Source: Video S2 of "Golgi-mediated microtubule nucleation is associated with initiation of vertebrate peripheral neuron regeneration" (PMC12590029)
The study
The authors dissect and dissociate dorsal root ganglia (DRG) from adult rats, which cuts the axons of the sensory neurons, then culture the single neurons and study the Golgi and microtubules as the cells respond to this injury.

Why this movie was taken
It is part of the basic description of untreated injured neurons. A dissociated rat DRG neuron was transfected with EB3-mScarlet-I, which labels growing microtubule plus-ends (shown green), and Galt7-NeonGreen, which labels the Golgi (called red in the video legend, magenta in these frames). The display colours are therefore not the colours of the fluorescent proteins. Single panel, live widefield imaging with a 63x objective, deconvolved, at 36 h after injury, for 2 min. Frames were taken as fast as possible; the exact interval is not stated, but 59 frames over 2 min would be about 2 s each. No clock or scale bar is visible in the frames.

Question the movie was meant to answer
Where in the neuron do growing microtubule ends appear, which way do they travel, and how are they placed relative to the Golgi?

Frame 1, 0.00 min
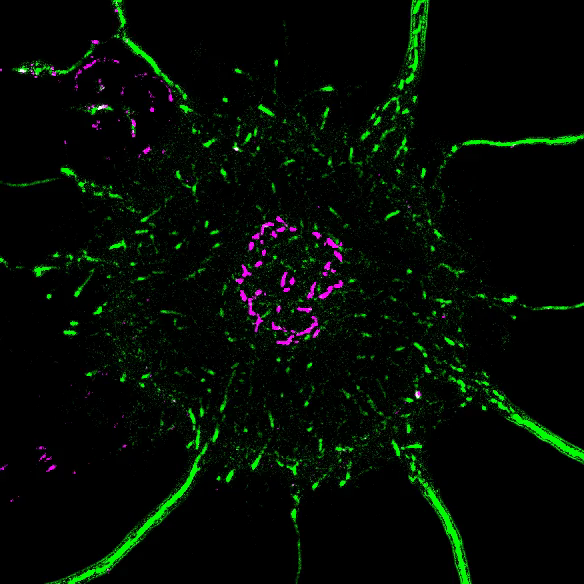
This adult sensory neuron lost its axon during dissociation and, 36 h later, is rebuilding processes: about ten neurites radiate from its soma, whereas in the ganglion a DRG neuron normally has a single stem axon that branches in two. Regrowth needs microtubules, both as scaffold and as tracks for motors carrying membrane and cargo. EB3 binds the GTP-tubulin-rich cap of a growing microtubule and leaves as the lattice behind it ages, so each short comet marks a polymerising plus-end, while stable or shrinking microtubules stay mostly unseen.

Galt7 shows the Golgi as separate short elements arranged in a ring, probably around the unlabelled nucleus, with a few inside it. In other cells microtubules can nucleate at the centrosome or the Golgi; in many mature neurons the centrosome loses this role. The movie can test whether comets emerge from these Golgi elements or elsewhere.

At this moment growth is widespread: comets fill the soma out to its edge, without an obvious single focus or crowding on the Golgi. They line up where the thicker neurites begin, suggesting that microtubules funnel into them. Within the neurites EB3 merges into near-continuous signal, probably densely packed ends plus some lattice-bound EB3. Direction and origin cannot be read from one frame.

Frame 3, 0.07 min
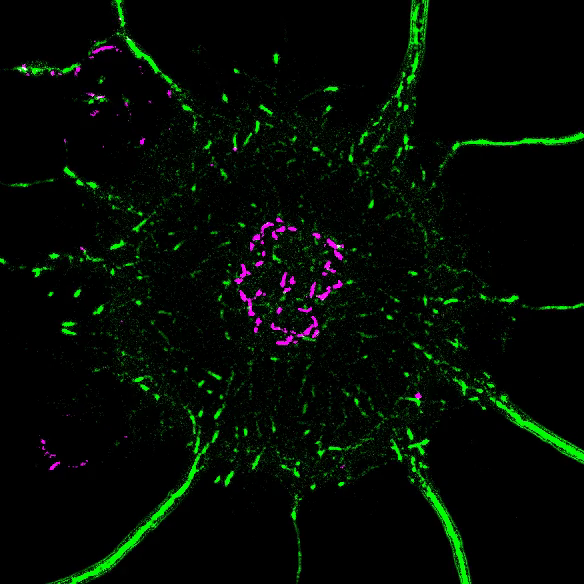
The microtubules are at different stages of growth, some elongating and others halted at the soma edge, while the Golgi keeps its arrangement. Between the Golgi ring and the cell margin, one comet travels away from the ring along its own axis over these four seconds, and a few near the rim edge outward, so the ends that can be followed mostly grow toward the periphery.

Many peripheral EB3 marks hardly move, and at least two comets near the margin lose their tails while their fronts stay put. The simplest reading is that these ends reached the cortex and stalled: with no fresh GTP-tubulin added, the cap ages and EB3 leaves. Cortical capture may hold them there.

Comets also lie beside and within the Golgi ring, but none can be traced to birth on an element. One peripheral comet lengthens from beside a tiny Galt7 spot; nucleation there is possible, as is chance passage. Galt7 flecks outside the soma rearrange every frame, so they are probably loose material, not this neuron's Golgi.

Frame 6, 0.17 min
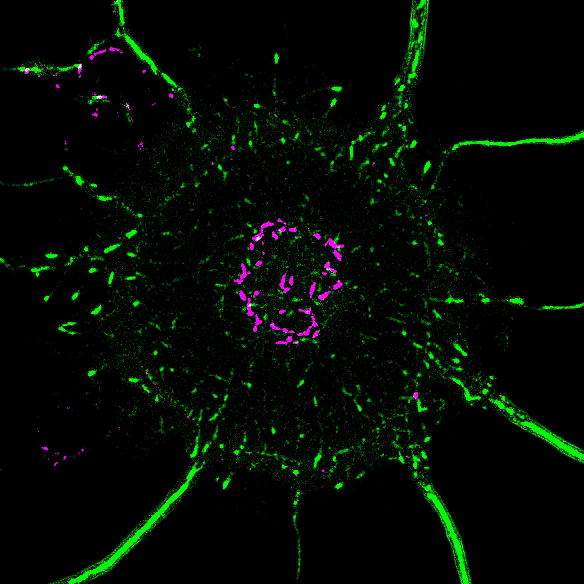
Microtubules keep growing outward over these six seconds, and some are now being steered by the cell edge. On the side of the soma facing several neurites, two comets advance along their own axes toward the margin, and others edge outward near the thin neurite bases. Where one thick neurite leaves the soma, and also in the concave margin between two neurites, EB3 marks become bent. Probably a growing end met the cortex or a neighbouring bundle and was deflected along it rather than stopping, which could guide microtubules into neurites. Other marginal ends still barely move.

The bent end in the concave margin is the one that lay beside the peripheral Galt7 spot. Its EB3 signal already extended to the soma side of that spot, so passage now seems likelier than nucleation there.

The Golgi ring stays put. EB3 overlaps a few elements for several seconds, but no comet clearly departs from them, and widefield overlap may just be superposition.

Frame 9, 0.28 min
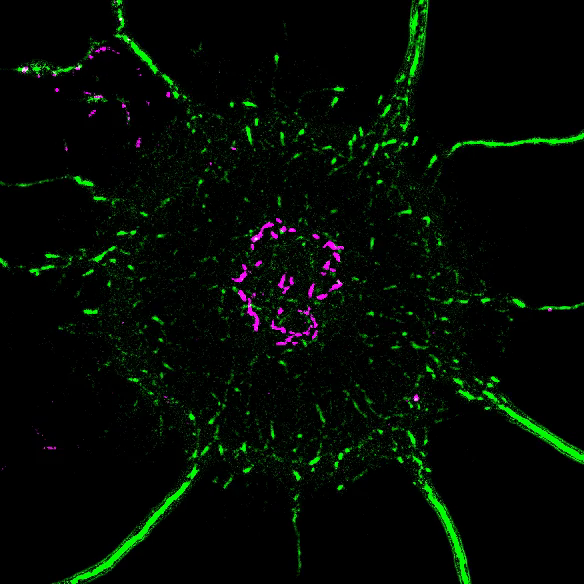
Individual microtubules are now meeting different fates at the soma edge. On the margin facing several neurites, most of the EB3 comets seen six seconds ago are gone and only a couple remain. Their microtubules probably paused or began shrinking once they reached the cortex, but EB3 cannot tell these apart. The bent end beside the peripheral Galt7 spot has also lost its signal, so deflection there did not lead to lasting growth.

Elsewhere, a comet creeps outward along its axis toward the base of a thin neurite, the clearest sign so far of an end heading into a process.

Two ends beyond the soma edge keep bright EB3 while hardly moving. A simple stall should let the cap fade, so the earlier explanation does not fit all stationary marks. Perhaps slow polymerisation is balanced by rearward actin flow, or cortical proteins stabilise the cap.

The Golgi ring keeps its layout, and no comet can be traced to birth on it.

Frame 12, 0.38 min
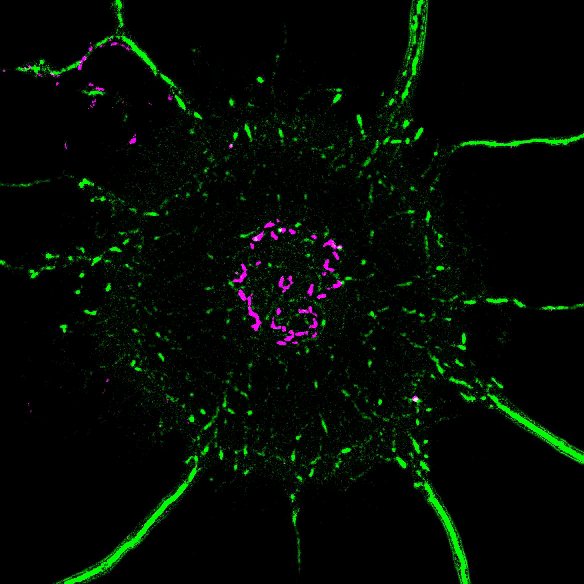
Microtubules are now visibly growing inside processes, and in more than one direction. In one thin neurite base, two separate EB3 comets each shift away from the soma, so these plus-ends point outward and could extend tracks for outward transport by most kinesins. At the base of the branched neurite, however, a bright comet advances steadily toward the soma. Another end, near the base of a different thin neurite, also creeps inward. Their minus-ends should lie farther out, or the microtubules have looped back. In the thick neurites the merged signal still hides single ends.

Near a thick neurite base, a comet lengthens and advances toward the margin. Another, which approached a thin neurite, stops short and shrinks to a dot, so reaching an entrance does not ensure entry. One of the long-lived ends beyond the soma edge also fades while the other persists, so any cap stabilisation there is temporary.

At the Golgi ring, EB3 first overlaps an element's tip, then sits just outside it for several seconds. This is the best candidate yet for Golgi nucleation, but its pause and possible superposition leave origin unproven.

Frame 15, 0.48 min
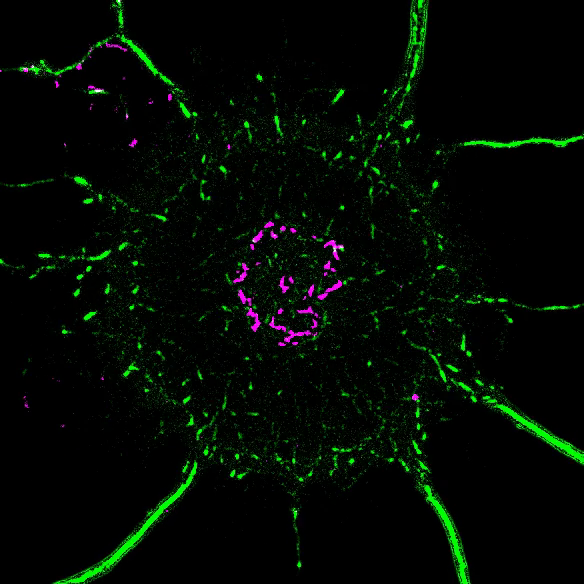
Most ends that can be followed still grow outward, but two microtubules clearly grow inward. In the base of the branched neurite, the bright EB3 comet keeps advancing toward the soma throughout these six seconds. Near another thin neurite, a second comet lies along the neurite's line and moves steadily toward the cell centre, its bright head leading and a fading tail pointing back to the process. Head and tail together show that these are plus-ends polymerising inward, so their minus-ends lie nearer the periphery: either the microtubules have looped back or they started away from the cell centre, perhaps in the neurites. Outward growth is therefore a bias, not a rule.

On the margin facing several neurites, one comet lengthens as it advances outward along its axis. Its neighbour advances, slows, then shrinks to a dot with a faint tail, as expected if polymerisation slowed and the cap was lost. At another thin neurite, ends line up in succession and edge outward, so several microtubules can supply one process.

The Golgi ring is unchanged. EB3 stays on one outer element without departing as a comet, which gives no new support for nucleation there.

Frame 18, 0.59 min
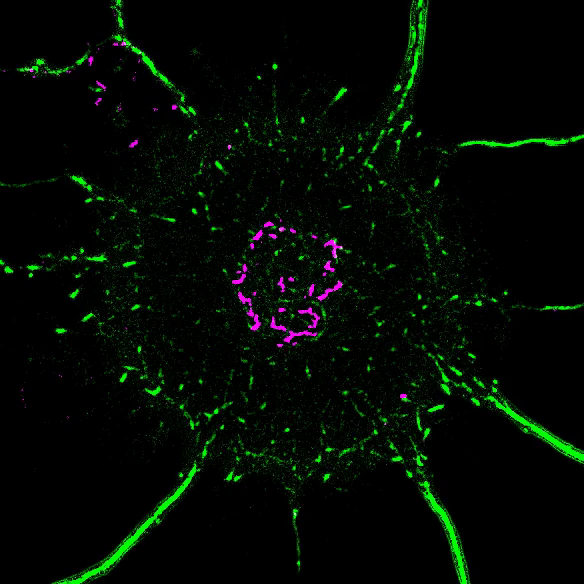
Both inward-growing microtubules continue, then one runs out. The comet near the thin neurite base keeps shifting toward the cell centre along its own axis throughout these six seconds, though where its minus-end sits is still hidden. The comet in the branched neurite reaches the soma edge, thins and loses EB3, so its growth probably slows or stops there.

Outward growth continues elsewhere. Ends line up in file toward a thick neurite, and the one nearest the centre advances slowly toward its base. In the neighbouring concave margin an EB3 streak appears and lengthens within about four seconds, far from the Golgi ring. It could be a new microtubule, or a paused or shrinking one that resumed growth.

The peripheral Galt7 spot, almost still at first, jumps inward in the last two seconds while the EB3 file stays behind. It is probably a mobile carrier, perhaps pulled by dynein, not a fixed nucleation site.

The Golgi ring holds its layout. A faint EB3 arc hugs one inner element without departing, so it may be a microtubule passing along it.

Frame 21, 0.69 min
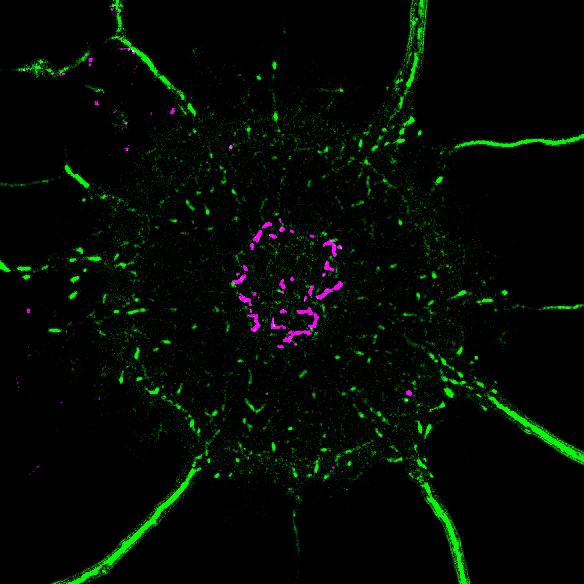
Microtubule ends are changing course in the cytoplasm as well as at the cell edge. Between the Golgi ring and the margin, an EB3 streak becomes a hook over the last two to four seconds, its tip turning partly back from the edge. It probably met another filament or organelle, although two overlapping ends could look similar. Such turning would make the loop-back explanation for inward growth more plausible.

At one thin neurite base, a comet lengthens outward along the process, so microtubules still enter. The streak that appeared in the concave margin barely advances and thins, and an end beyond the soma edge loses most of its EB3, consistent with fading growth caps.

The peripheral Galt7 spot shifts briefly sideways and slightly outward, then pauses beside an EB3 dot. With no sustained inward run, my dynein suggestion is weaker.

The Golgi ring holds. EB3 at its outer element and the arc along the inner one both fade without a traceable comet leaving, so Golgi nucleation gains no support.

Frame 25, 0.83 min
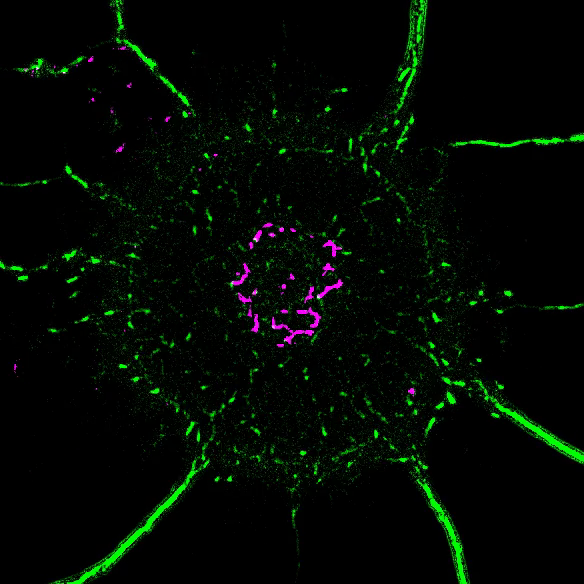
Growth is now often cut short, and several microtubules end up aligned along the soma edge instead of leaving the cell. At one thin neurite base, a comet advances outward for about two seconds, then stalls and shrinks, as expected if its growth cap runs down. In the concave margin between two thick neurites, two neighbouring EB3 marks give way to one longer streak along the edge, which stays bright for several seconds. Cortical guidance or bundling could explain it.

The hooked comet between the Golgi and the margin breaks up within about four seconds without continuing inward. This weakens my earlier reading of it as one turning microtubule; two overlapping ends now seem at least as likely.

The Golgi ring holds, but in the last frame short EB3 streaks sit against its outer elements, two of them beside one element and pointing away from it. They could be newly nucleated or passing microtubules; only sustained outward movement from the element would favour nucleation. The peripheral Galt7 spot stays nearly still.

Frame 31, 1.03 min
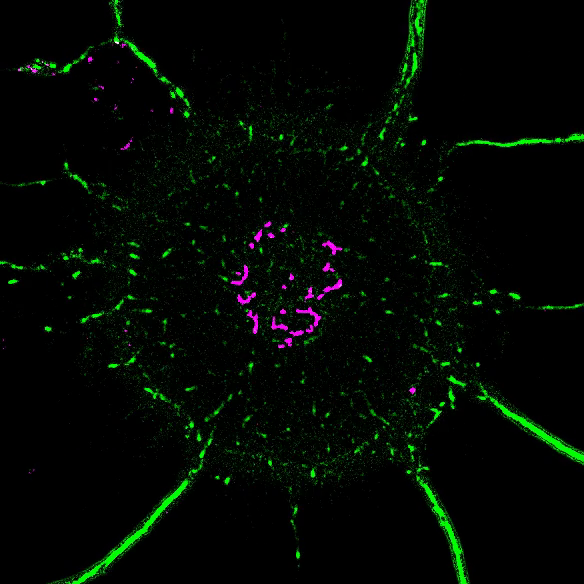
Microtubule growth beside the Golgi gets its clearest test here, and the result is mixed. The EB3 streak at one outer element overlaps the element, then lies just outside it about two seconds later, pointing toward the cell edge. It stays there and fades instead of travelling on. Short-lived growth from the Golgi is possible, but so is a passing microtubule that paused. The ring keeps its layout.

Inward growth recurs in two processes. In one smooth neurite, the leading edge of a thick EB3-rich segment moves toward the soma throughout most of these twelve seconds, probably several plus-ends advancing together. In the branched neurite, a new EB3 mark beside the main bundle also moves inward. These neurites probably hold some microtubules with minus-ends outward.

Between the ring and a thick neurite base, curved EB3 streaks recur along nearly the same path, including two side by side that soon dim. Probably successive ends grow along existing microtubules, a way of reinforcing routes toward a process.

The streak along the concave margin breaks into dots, then partly re-forms, so that alignment is dynamic. In one thin neurite, an EB3 dot appears well beyond the soma and creeps outward over about eight seconds, a newly active but slow end. The peripheral Galt7 spot stays nearly still.

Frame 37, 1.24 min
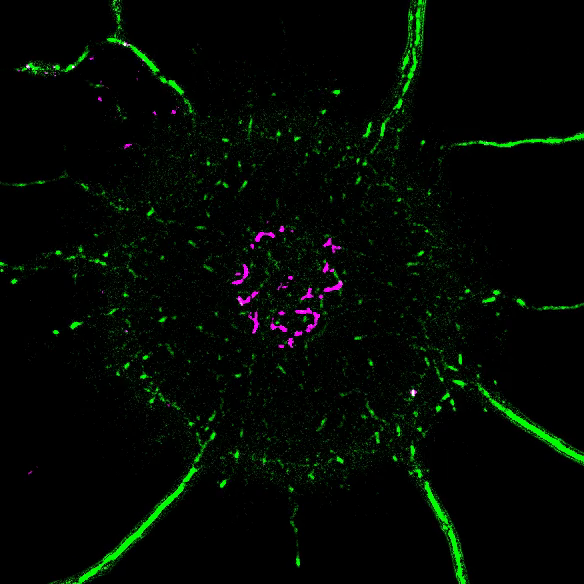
Outward growth into thin processes continues, while one inward end runs out. The EB3 dot far along a thin neurite creeps steadily away from the soma across these twelve seconds, so its microtubule is still polymerising, though slowly. At another thin neurite, an end lying beyond the soma edge advances toward the process. In the branched neurite, the EB3 mark beside the bundle moves on toward the soma for about six seconds, then fades.

Stalling is not confined to the cortex: between the Golgi ring and the margin, an EB3 streak stays almost in place for about eight seconds. An obstacle or other filaments may hold it there. In the concave margin, the long edge-aligned streak is lost, confirming that this alignment is temporary.

EB3 builds up on the nearly still peripheral Galt7 spot, which reopens the possibility of nucleation or capture there, but no comet leaves it. EB3 likewise lingers on one outer Golgi element without a traceable departure. The ring keeps its layout, with only small shape changes in its elements.

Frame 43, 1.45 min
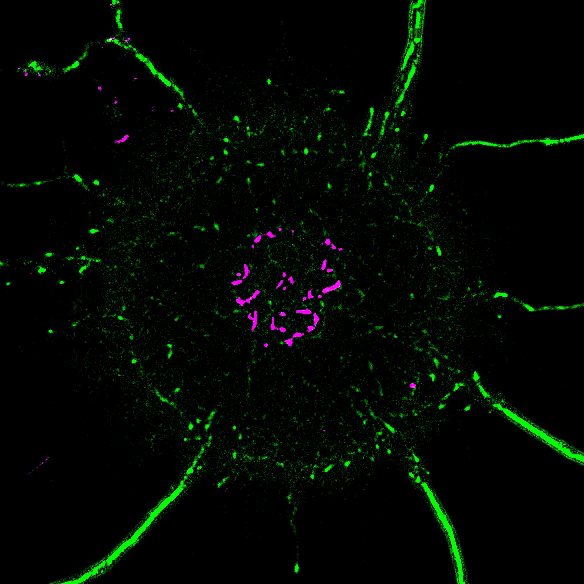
Growing microtubules are converging on neurite entrances, and several that reached them keep growing outward. Between the Golgi ring and a thick neurite base, curved EB3 streaks extend along neighbouring paths that meet near the entrance, and a bright comet emerges where they join. This supports the earlier idea that successive ends follow shared routes, perhaps existing microtubules. At another thick neurite, a comet's front advances outward beside the bundle. In two thin neurites, EB3 ends also move outward, including the slow one far from the soma, whose polymerisation is now sustained over about 33 seconds.

Edge alignment in the concave margin returns, so cortical guidance there is recurrent although each alignment is brief.

The peripheral Galt7 spot itself moves: it jumps inward within about two seconds and leaves most of its EB3 behind, then slips part of the way back and stops with an EB3 streak on its outer side. A spot that parts from its EB3 is more likely a mobile carrier meeting microtubule ends by chance than a fixed nucleation site. Below one Golgi element, a faint straight EB3 line persists toward the periphery. It is probably weak lattice binding along a microtubule; whether that microtubule began at the Golgi remains unknown. The ring keeps its layout.

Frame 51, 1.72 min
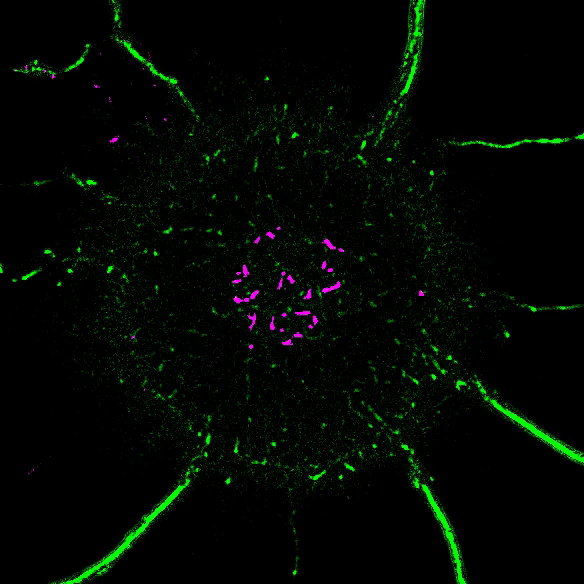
Microtubule traffic stays focused on the neurite entrances, and several ends keep polymerising outward. Near one thick neurite base, EB3 builds into a long line reaching the entrance, then breaks up within about two seconds; its reappearance on a similar path again favours shared routes. Beside the neighbouring thick neurite, streaks line up toward the entrance. One comet advances outward along a thin neurite. The slow end far from the soma creeps on until about 1.6 min, after roughly 40 seconds of growth, then halts. Another end beyond the soma edge travels mostly parallel to the margin, so growth there need not point directly outward.

The peripheral Galt7 spot, nearly still for many seconds, vanishes, and about six seconds after its last sighting a similar spot appears near another neurite, about one Golgi-ring width away. If it is the same one, it covered that distance some twenty times faster than a typical comet grows, so a motor rather than a polymerising end must have moved it; its identity is unproven.

The Golgi ring holds overall, although one small element shifts along its outer rim toward the persistent faint EB3 line. That line might be a microtubule contacting it, but no comet can be seen emerging from the element.

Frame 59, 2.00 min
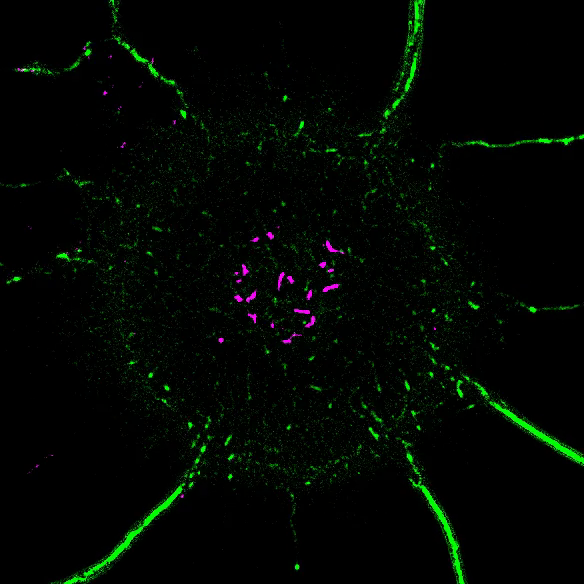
The clearest event is at the Golgi: the small element beside the faint EB3 line stays put at first, then glides off around the outside of the ring for about ten seconds, while the line keeps its place. That microtubule is therefore not anchored to this element. A motor may be carrying the element along another, unlabelled track. The rest of the ring holds, and no comet can be traced leaving it.

In the branched neurite, another EB3 comet advances steadily toward the soma for about fourteen seconds. Inward growth has now recurred there, which favours a lasting set of microtubules with minus-ends outward over one stray loop.

Near the thick neurite entrances, EB3 streaks still line up and one comet advances along its axis. Other growth ends: two streaks along the concave margin fade after about six seconds, and an end beside a thick neurite stays bright, then dims in place. The slow end far along the thin neurite no longer advances; EB3 there fades, and the final bright dot lies slightly nearer the soma, so may be another microtubule.

Over two minutes, ends appear throughout the soma and mostly grow outward. Golgi nucleation remains unproven, not excluded.

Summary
This injured sensory neuron is regrowing about ten neurites 36 h after losing its axon. It supplies them with microtubules whose plus-ends grow throughout the soma, from the Golgi region to the cell edge. Most traceable ends grow outward from 0.07 min on. Some stall or bend at the cortex (0.07–0.28 min), while others extend along thin neurites (0.38, 1.24–1.72 min). A minority grow inward: one crosses the soma edge region toward the centre (0.28–0.59 min), and two neurites carry soma-directed EB3, one of them repeatedly (0.28–0.55, 0.90–1.14, 1.76–2.00 min). Ends repeatedly follow similar paths to thick neurite entrances (1.03–1.72 min), whereas alignment along the concave margin forms and dissolves.

The Golgi ring stays in place, and one element glides around its outside by 2.00 min. The Galt7 area in the ring falls by nearly half and bright soma comets by more than half. EB3 also dims in the unsaturated neurites, by about a third or more, and a second neuron in the same study fades similarly within its zero-minute drug recording. Bleaching is therefore the simplest explanation, and I cannot conclude that polymerisation slowed or the Golgi fragmented.

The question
The movie answers this partly. Location is clear: EB3-marked ends occur throughout the soma and in neurites (0.00–2.00 min), with no enrichment beside Golgi elements. Direction is clear as a bias: among 131 well-followed soma ends, 77 grow outward, 16 inward and 38 sideways. Brightness patterns also drift outward in the thick neurites, although single ends merge there. In cultured adult DRG neurons, 98% of comets in neurites ran outward (PMC12876149), so the inward ends in two neurites are notable. The outward bias already exists at the Golgi ring, and its best-fit centre lies inside the ring. Many minus-ends therefore probably lie toward the cell centre. Origin is unresolved. Ends first appear beside Golgi elements no more often than chance predicts, and streaks at outer elements (0.38, 0.83–1.03 min) do not become sustained growth. Yet comets far from the Golgi do not argue against a Golgi origin, because EB3 shows where a microtubule grows, not where it began. In fly neurons, comets start at both Golgi and other sites in the soma (PMC7394546). Golgi, centrosomal or other central nucleation, or regrowth on an existing radial array, would all fit.

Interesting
First, plus-ends repeatedly grow toward the soma in the branched neurite, and an EB3-rich front does so in another. Mixed microtubule polarity could make these processes weaker candidates for the new axon. The inward movement is secure in the branched neurite, the consequence is a guess. Following the same cell until one neurite dominates would test whether outward polarity predicts the winner.

Second, some ends beyond the soma edge keep bright EB3 while barely moving (0.28–0.38 min). Slow growth may be balanced by rearward actin flow, or cortical proteins may preserve the cap. The observation is fairly secure, the cause is not. Imaging tubulin, EB3 and actin together, then inhibiting myosin II or depleting CLASP, could separate them.

Third, small Galt7 bodies move: one element leaves its place by the ring and glides around it (about 1.8–2.00 min), and a peripheral spot makes short inward jumps and returns (0.59, 1.28 min). They could be motor-driven Golgi fragments or carriers. Tracking them with labelled microtubules and a second Golgi marker, with and without dynein or kinesin inhibition, would identify them and their motors.

